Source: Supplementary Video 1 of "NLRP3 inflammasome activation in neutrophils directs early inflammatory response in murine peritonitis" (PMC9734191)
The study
The authors inject thioglycollate into the peritoneum of mice with (Nlrp3+/+) or without (Nlrp3-/-) the inflammasome sensor NLRP3, and test what NLRP3 and neutrophils do in early peritonitis, including leukocyte interaction with the vessel wall.

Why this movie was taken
It is one of two intravital microscopy videos used to compare leukocytes in mesenteric venules of the two genotypes. The file's caption does not give the genotype; from the file order it is probably Nlrp3+/+ after thioglycollate, but this is not certain. The mouse is anaesthetised and the mesentery is exteriorised. Rhodamine 6G, injected into the blood, labels circulating leukocytes (bright in this greyscale fluorescence image). The venules chosen were 150 ± 50 µm wide. Single panel, 32x objective, no scale bar. The printed clock runs from 5:32:30P to 5:32:40P, about 10 s; it is the time of day, not time after injection.

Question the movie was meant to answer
How many leukocytes roll along the venule wall, and how fast do they move?

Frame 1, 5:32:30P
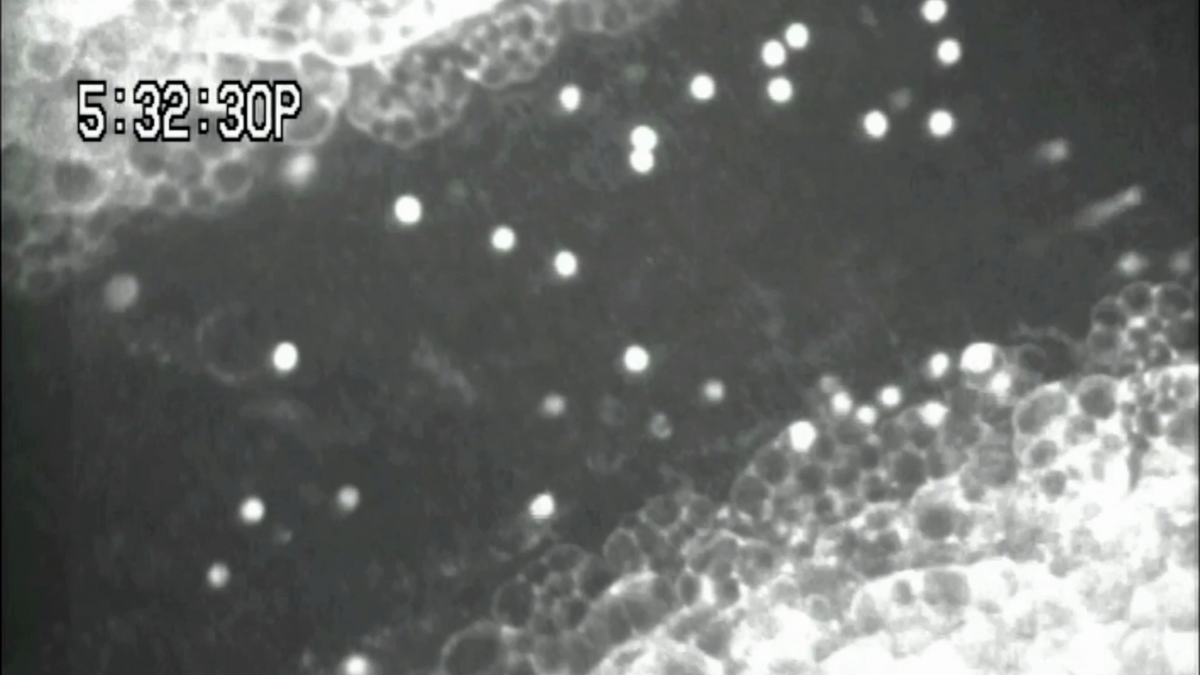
This is a mesenteric venule running between two borders of fat, the kind of vessel from which leukocytes leave the blood during peritonitis. Rhodamine 6G collects in mitochondria, so leukocytes shine while red cells, which have none, leave the lumen dark. The adipocytes have taken up dye too, their thin cytoplasm outlining dark lipid.

In inflamed venules generally, endothelial P- and E-selectin catch leukocyte ligands such as PSGL-1 in short-lived bonds. Cells therefore roll far more slowly than the blood, and chemokine-activated integrins can then arrest them. The experiment asks whether NLRP3 changes how many cells roll and how fast. This animal is probably Nlrp3+/+ after thioglycollate.

The venule already carries many leukocytes, with more than twenty compact, round cells spread across its width. Their crisp outlines mean they barely move during one exposure, as expected of cells held at the wall, probably the wall face in focus. One leukocyte is instead smeared into a streak along the vessel axis, so it is moving much faster than the rest, either skipping along the wall or carried in the stream. Dimmer, blurred cells probably lie at other depths. Several leukocytes cluster at the fat border; they could be adherent or already outside the vessel. A single frame cannot separate rolling from firm adhesion.

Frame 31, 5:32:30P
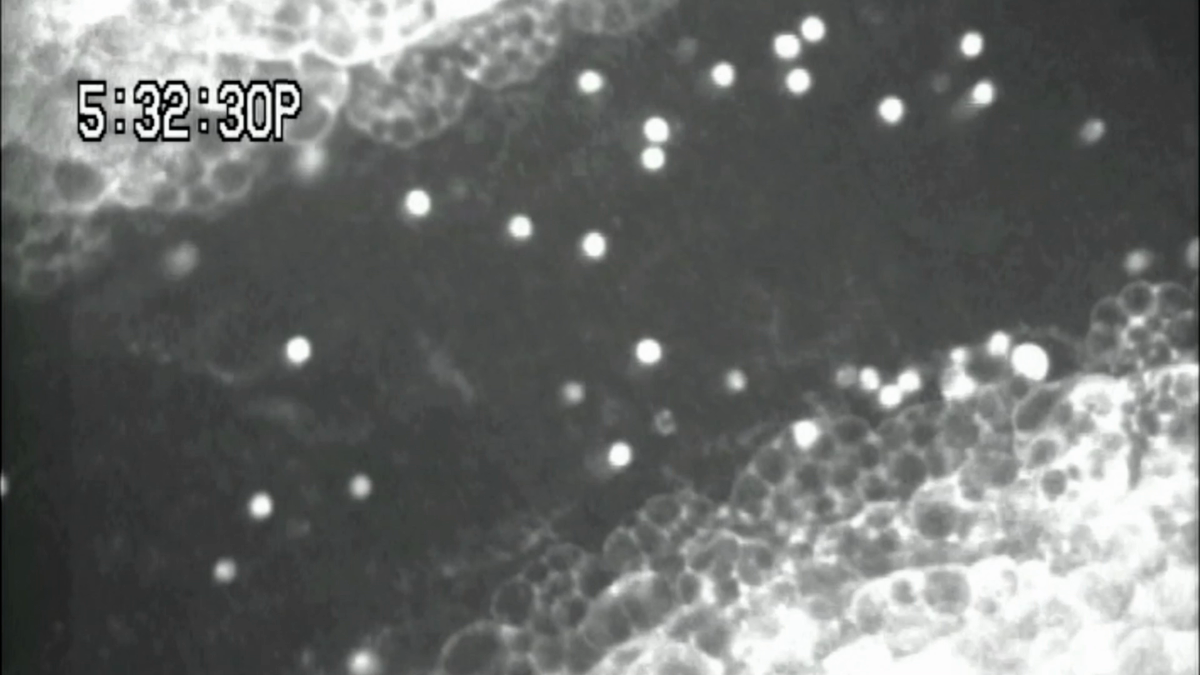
Most of these leukocytes are rolling rather than firmly arrested: nearly all advance along the vessel in one direction while the fat stays fixed. In half a second most cover about half to one and a half cell diameters, each at its own pace; a touching pair separates as one cell outpaces the other. Independent braking by short-lived bonds, probably selectin-mediated, fits this.

Rolling is also uneven. One cell near the lower fat border lurches into a streak, then slows and rounds up, as if bonds broke and new ones caught it; another accelerates late. The earlier streaked cell remains visible long enough to cover only two to three diameters in about a sixth of a second before leaving, so it was probably skipping along the wall, not free-flowing.

Several border leukocytes also advance, so most are probably still inside the venule, partly overlain by fat; the large bright disc there may be a leukocyte magnified by a lipid droplet. One border cell barely moves and could be adherent, but this interval is too short to tell.

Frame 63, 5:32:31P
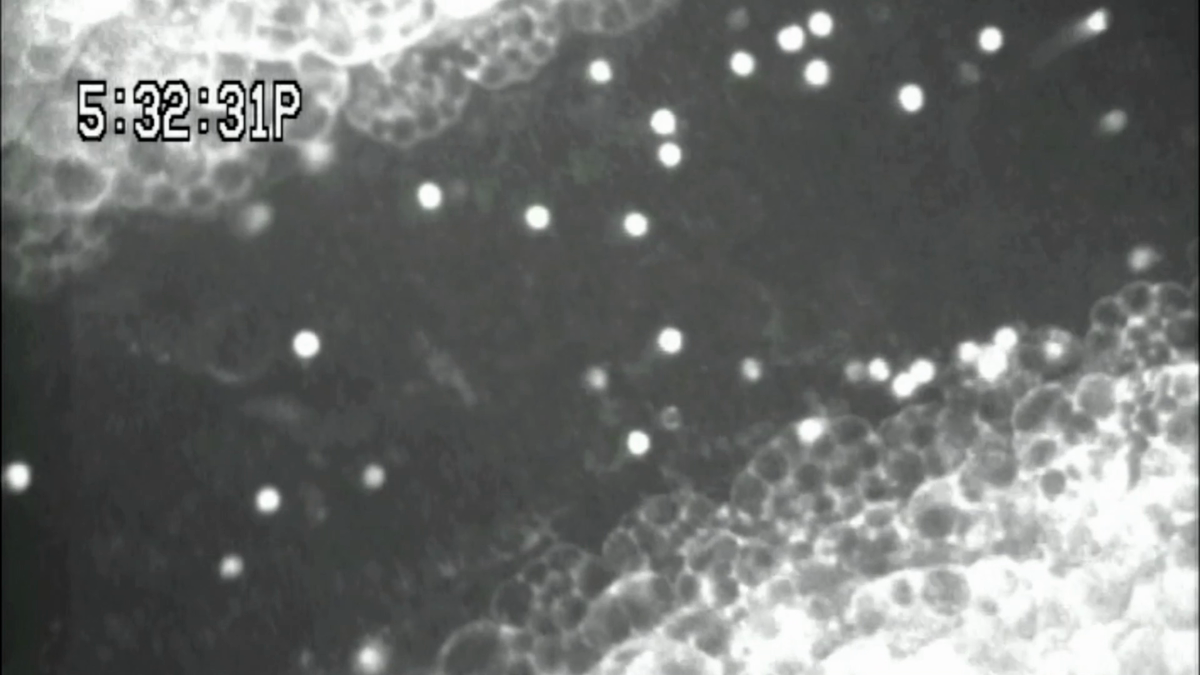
The same leukocytes keep rolling, so their attachment to the wall is being continually broken and remade. Over about half a second most advance a third to just over one cell diameter downstream; one bright mid-vessel cell surges through two, then slows again, consistent with losing and regaining tethers. The cell that had begun accelerating goes further: it travels more than five diameters, trails a streak and does not slow, so probably few bonds now hold it. A blurred cell beside the upper fat also moves quickly, nearly four diameters, perhaps at another depth.

Neighbours still differ. In two side-by-side pairs one cell gains on the other although local flow should be similar, pointing to differences in bonding, perhaps ligand density.

At the lower border the oversized disc gives way to a dimmer, ordinary-sized cell slightly downstream, supporting droplet magnification. Border cells roll on and bunch together, while the one over the fat barely shifts: very slow rolling or adhesion remain possible. No cell visibly crosses the wall.

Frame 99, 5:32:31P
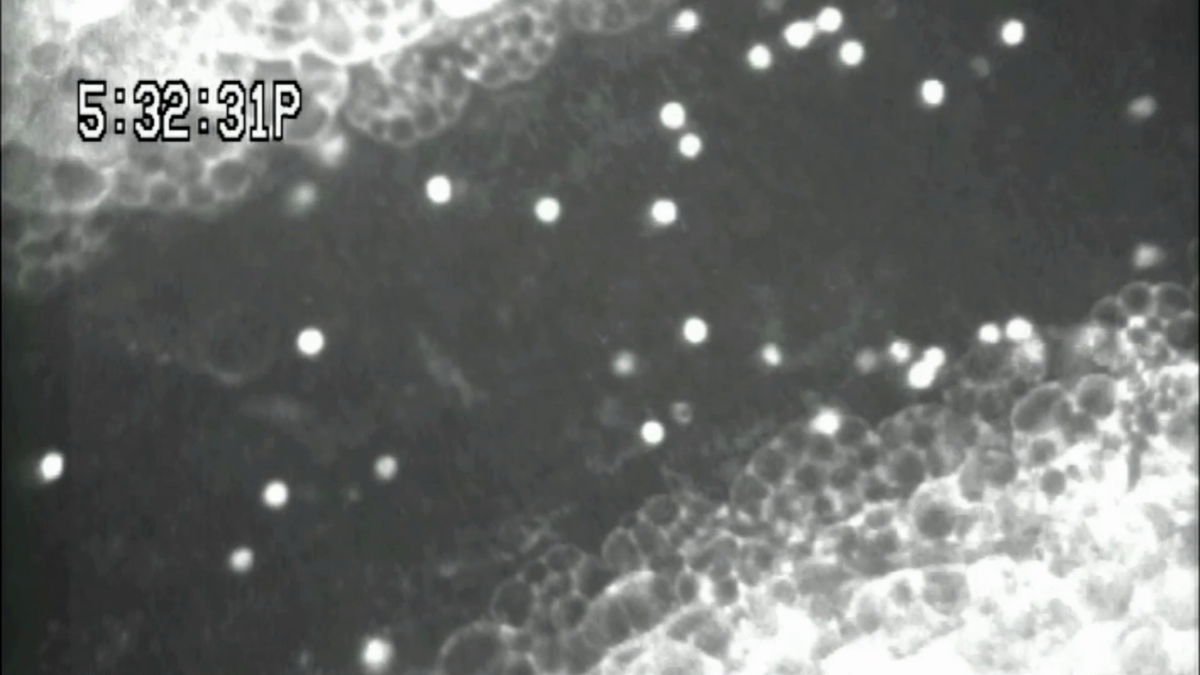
The wall brakes two fast leukocytes in this interval, showing how quickly broken attachments can be remade. Near the upper fat, a bright cell creeps at first, then stretches along the flow and jumps downstream. It slows and becomes round again, having covered more than four diameters. Probably its last tethers broke and new selectin bonds caught it. The streaking cell that had escaped earlier also slows, from about ten to about four diameters per second, and loses its trail just before it leaves the view, so it too was probably being recaptured.

Most other cells keep rolling, from about a fifth to one and a half diameters in 0.6 s. In the touching mid-vessel pair the leading cell pulls ahead, again suggesting cell-to-cell differences in bonding.

At the lower border, a cell over the fat edge, probably the suspected adherent one, moves a little over a third of a diameter, which favours slow rolling over arrest. The bright leukocyte in the nearby cluster dims and brightens as it passes droplets, consistent with lipid optics. One blurred cell farther downstream barely moves and remains a candidate for adhesion.

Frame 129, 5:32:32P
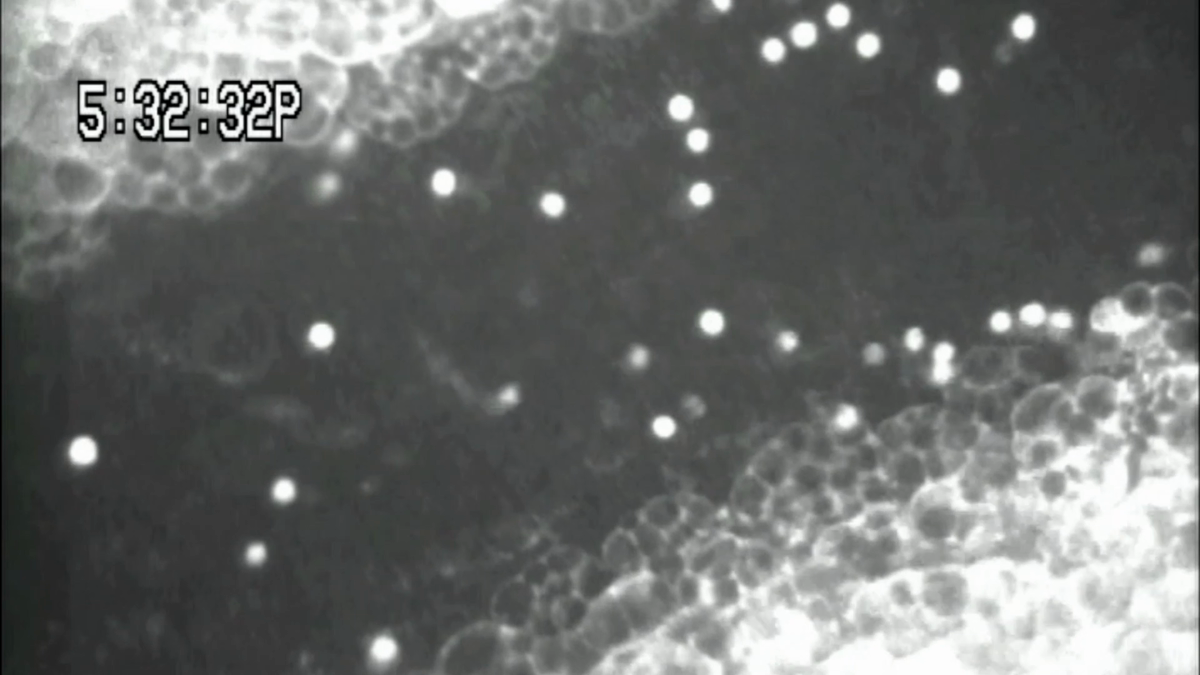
A rolling leukocyte in the upstream half of the venule loses its hold and is probably recaptured within a fraction of a second. It creeps at first, then jumps about four to five diameters along the flow and slows again. The jump is fast, but brightness and direction fit one cell; fresh selectin bonds probably braked it. A mid-vessel cell also speeds up late, closing on two slower cells that hold nearly the same spacing.

Most others advance only a fifth to two-thirds of a diameter, so slow rolling still dominates. In the touching pair beside the lower fat, the trailing cell gains on its partner.

At that border, a leukocyte hidden by fat slides downstream into clear view as an ordinary round cell, good evidence that it was inside the lumen beneath overlying fat. The lipid droplets ahead brighten, probably refracting another passing cell. The cell over the fat edge advances again, further favouring rolling, whereas the blurred downstream one barely shifts and remains the best candidate for adhesion.

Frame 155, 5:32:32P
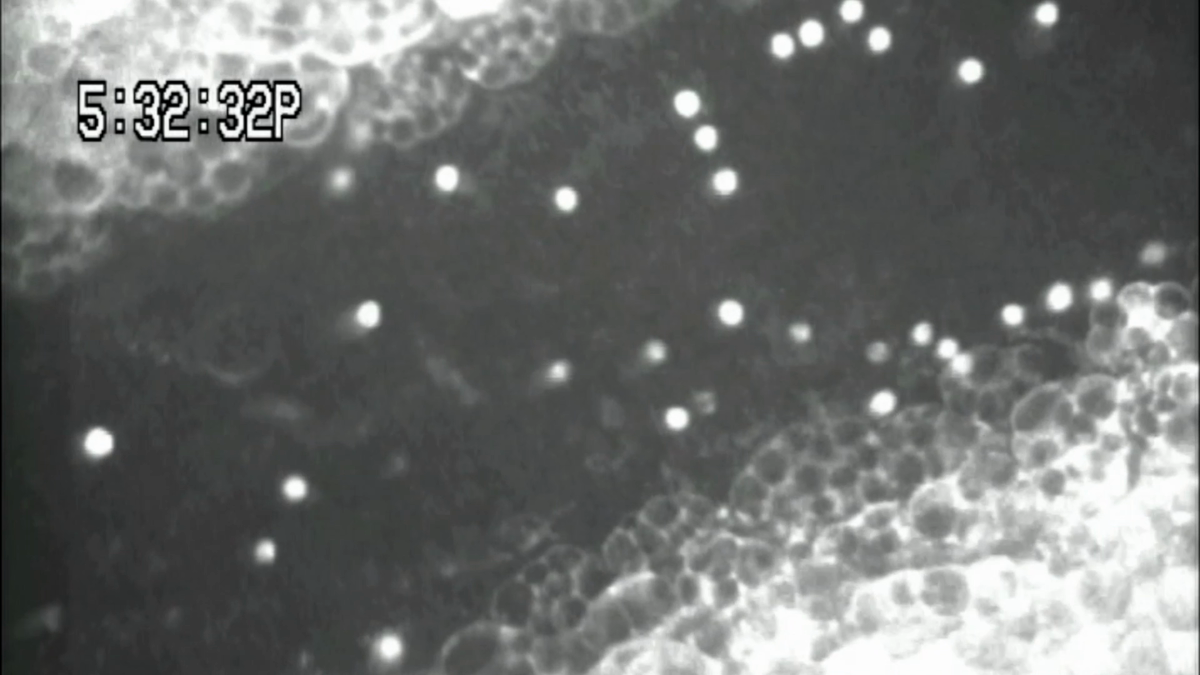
Rolling continues without a sudden escape, and the differences between cells are now clear. Two upstream leukocytes each cover about two diameters at a fairly steady pace. One near them on the upper side moves about a third, and most others cover a third to one. Steady fast rolling suggests that some cells are held by fewer or shorter-lived tethers, so not every quick cell has lost its hold.

In the touching pair beside the lower fat, the trailing leukocyte slides around its slow partner and passes it. Flow there should be similar, so bonding probably differs. Nearby, a tight trio spreads out as its leader pulls ahead, then slows.

The cell over the fat edge advances over one diameter and clears the droplets, making arrest very unlikely. Brightness also shifts from one droplet to the next downstream, supporting refraction of a leukocyte passing beneath. The blurred downstream cell still hardly moves, strengthening its case for adhesion, though very slow rolling remains possible.

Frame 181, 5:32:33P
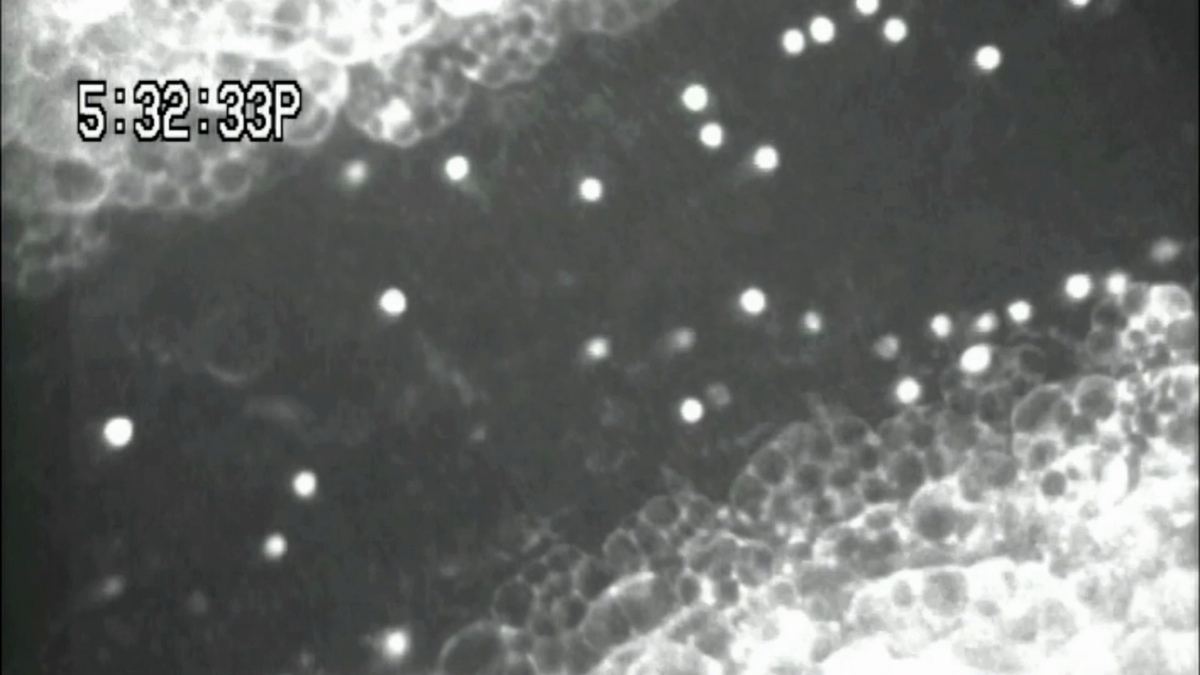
The blurred downstream leukocyte, until now the best candidate for adhesion, creeps about half a diameter with the flow, so slow rolling is now likelier than arrest. None of the clearly followed cells holds still: integrin-mediated arrest, if it occurs here, is rare or too slow to show in these few seconds.

Rolling speeds still differ between neighbours. In the upper mid-vessel trio, one cell steadily pulls nearly two diameters ahead while its partners move only about a third, probably held by more or longer-lived selectin bonds. At the lower border, the middle cell of a tight group deforms into a smear, slips past its neighbour and rounds up again. Brief tether loss is likely, although the lipid edge may distort its shape. The neighbour it passed brightens and enlarges over a droplet, as expected from refraction.

In the upper fat, a new bright patch shifts downstream from droplet to droplet, probably a leukocyte rolling in lumen hidden beneath that border too.

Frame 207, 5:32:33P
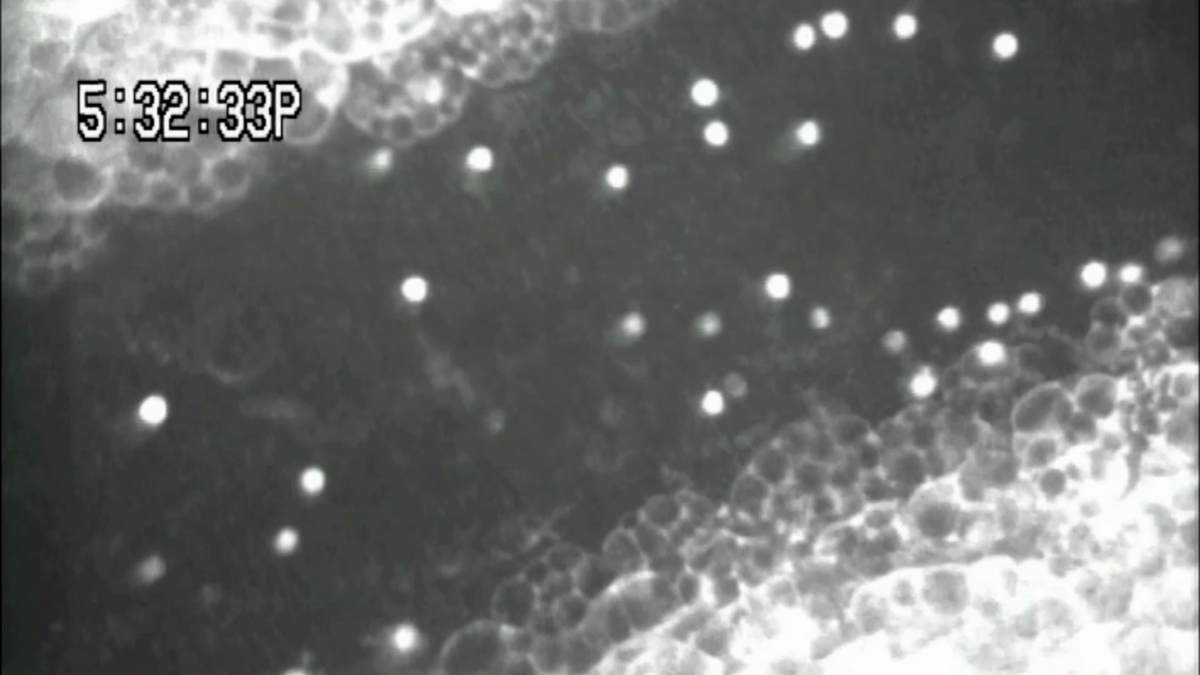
Rolling stays slow and continuous, and the differences between cells now look lasting rather than momentary. In the upper mid-vessel trio, the leader that was already pulling away gains another two diameters and speeds up late, while its nearest partner covers less than a fifth. A cell that stays fast over two intervals probably carries fewer effective selectin ligands, or rolls on a wall patch with less selectin; chance bond breakage alone fits less well.

Upstream, a blurred, elongated leukocyte lurches forward, then slows and rounds up, consistent with brief tether loss and recapture. A bright cell nearby also speeds up late. Along the lower border, a loose file of leukocytes advances by about half a diameter each and keeps similar spacing. The blurred cell farthest downstream moves only about a quarter diameter, still very slow rolling.

Beneath the upper fat, the bright patch moves on downstream between droplets, strengthening the case for a hidden rolling leukocyte. Cells leave downstream as another appears at the upstream edge, so the flux continues.

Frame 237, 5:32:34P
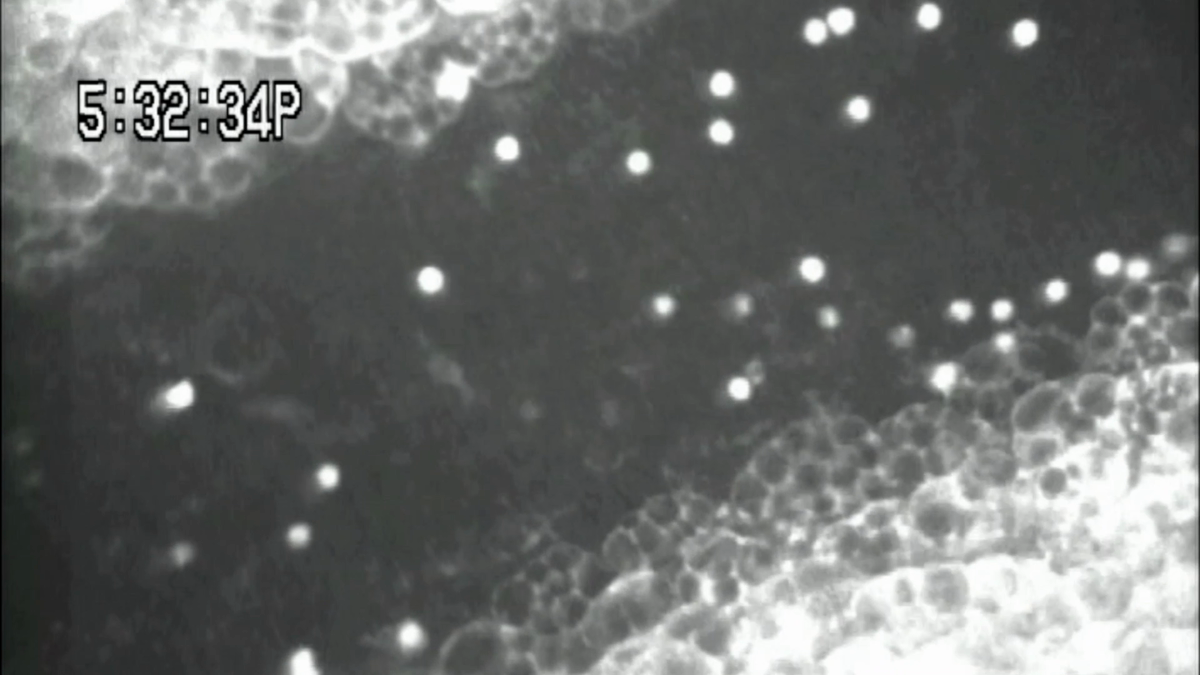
The quick mid-vessel leader is being braked again. It covers about two and a half diameters in a third fast interval, but trails a faint smear at first, then slows and rounds up. Its nearest former companion still creeps less than a fifth. The leader has stayed fast over fresh wall, so its own weak tethering is a likely explanation, though a long lane of wall with less selectin or faster flow is not excluded; the late slowing shows that bonds still catch it.

Two dimmer leukocytes nearby each advance well over one diameter while keeping their spacing, so similar local conditions can give matched rolling, perhaps at a slightly different depth. Far upstream, a bright cell creeps, then lurches into a smear at the end, probably losing tethers; recapture is not yet visible.

A cell approaching the upper fat lobule fades at its edge, while the patch beneath that lobule moves on and brightens, supporting hidden lumen there. At the lower border, a rolling cell dims over a droplet. Another leukocyte enters upstream, and no clearly followed cell arrests.

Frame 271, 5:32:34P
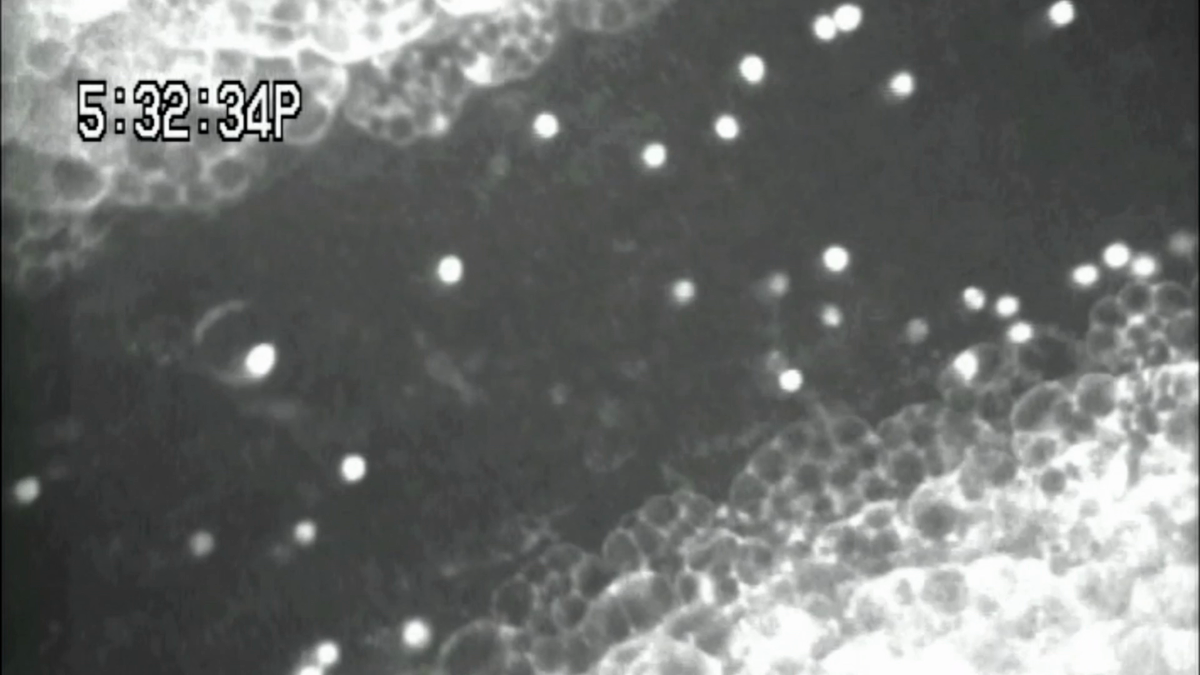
Selectin-type recapture is the likeliest reading for the far upstream leukocyte that lurched last time: it travels nearly four diameters, fastest in the first half, then slows while staying attached to the same path along the wall. A crescent of a faint ring beside it lights up as it passes, probably an isolated fat cell or droplet bending its light.

Another leukocyte near the lower border creeps, suddenly jumps about one diameter with a smear, passes a dimmer neighbour and slows within a fraction of a second, again probably brief tether loss. Two cells side by side in the upper mid-vessel still differ, one gaining over a diameter and the other less than half.

One small dim mid-vessel leukocyte hardly moves while its neighbours advance. That tempers my earlier view that no followed cell holds still: it could be integrin-arrested, but so short a pause also fits very slow rolling. Upstream, a new leukocyte enters and what looked like one cell resolves into two, so flux continues.

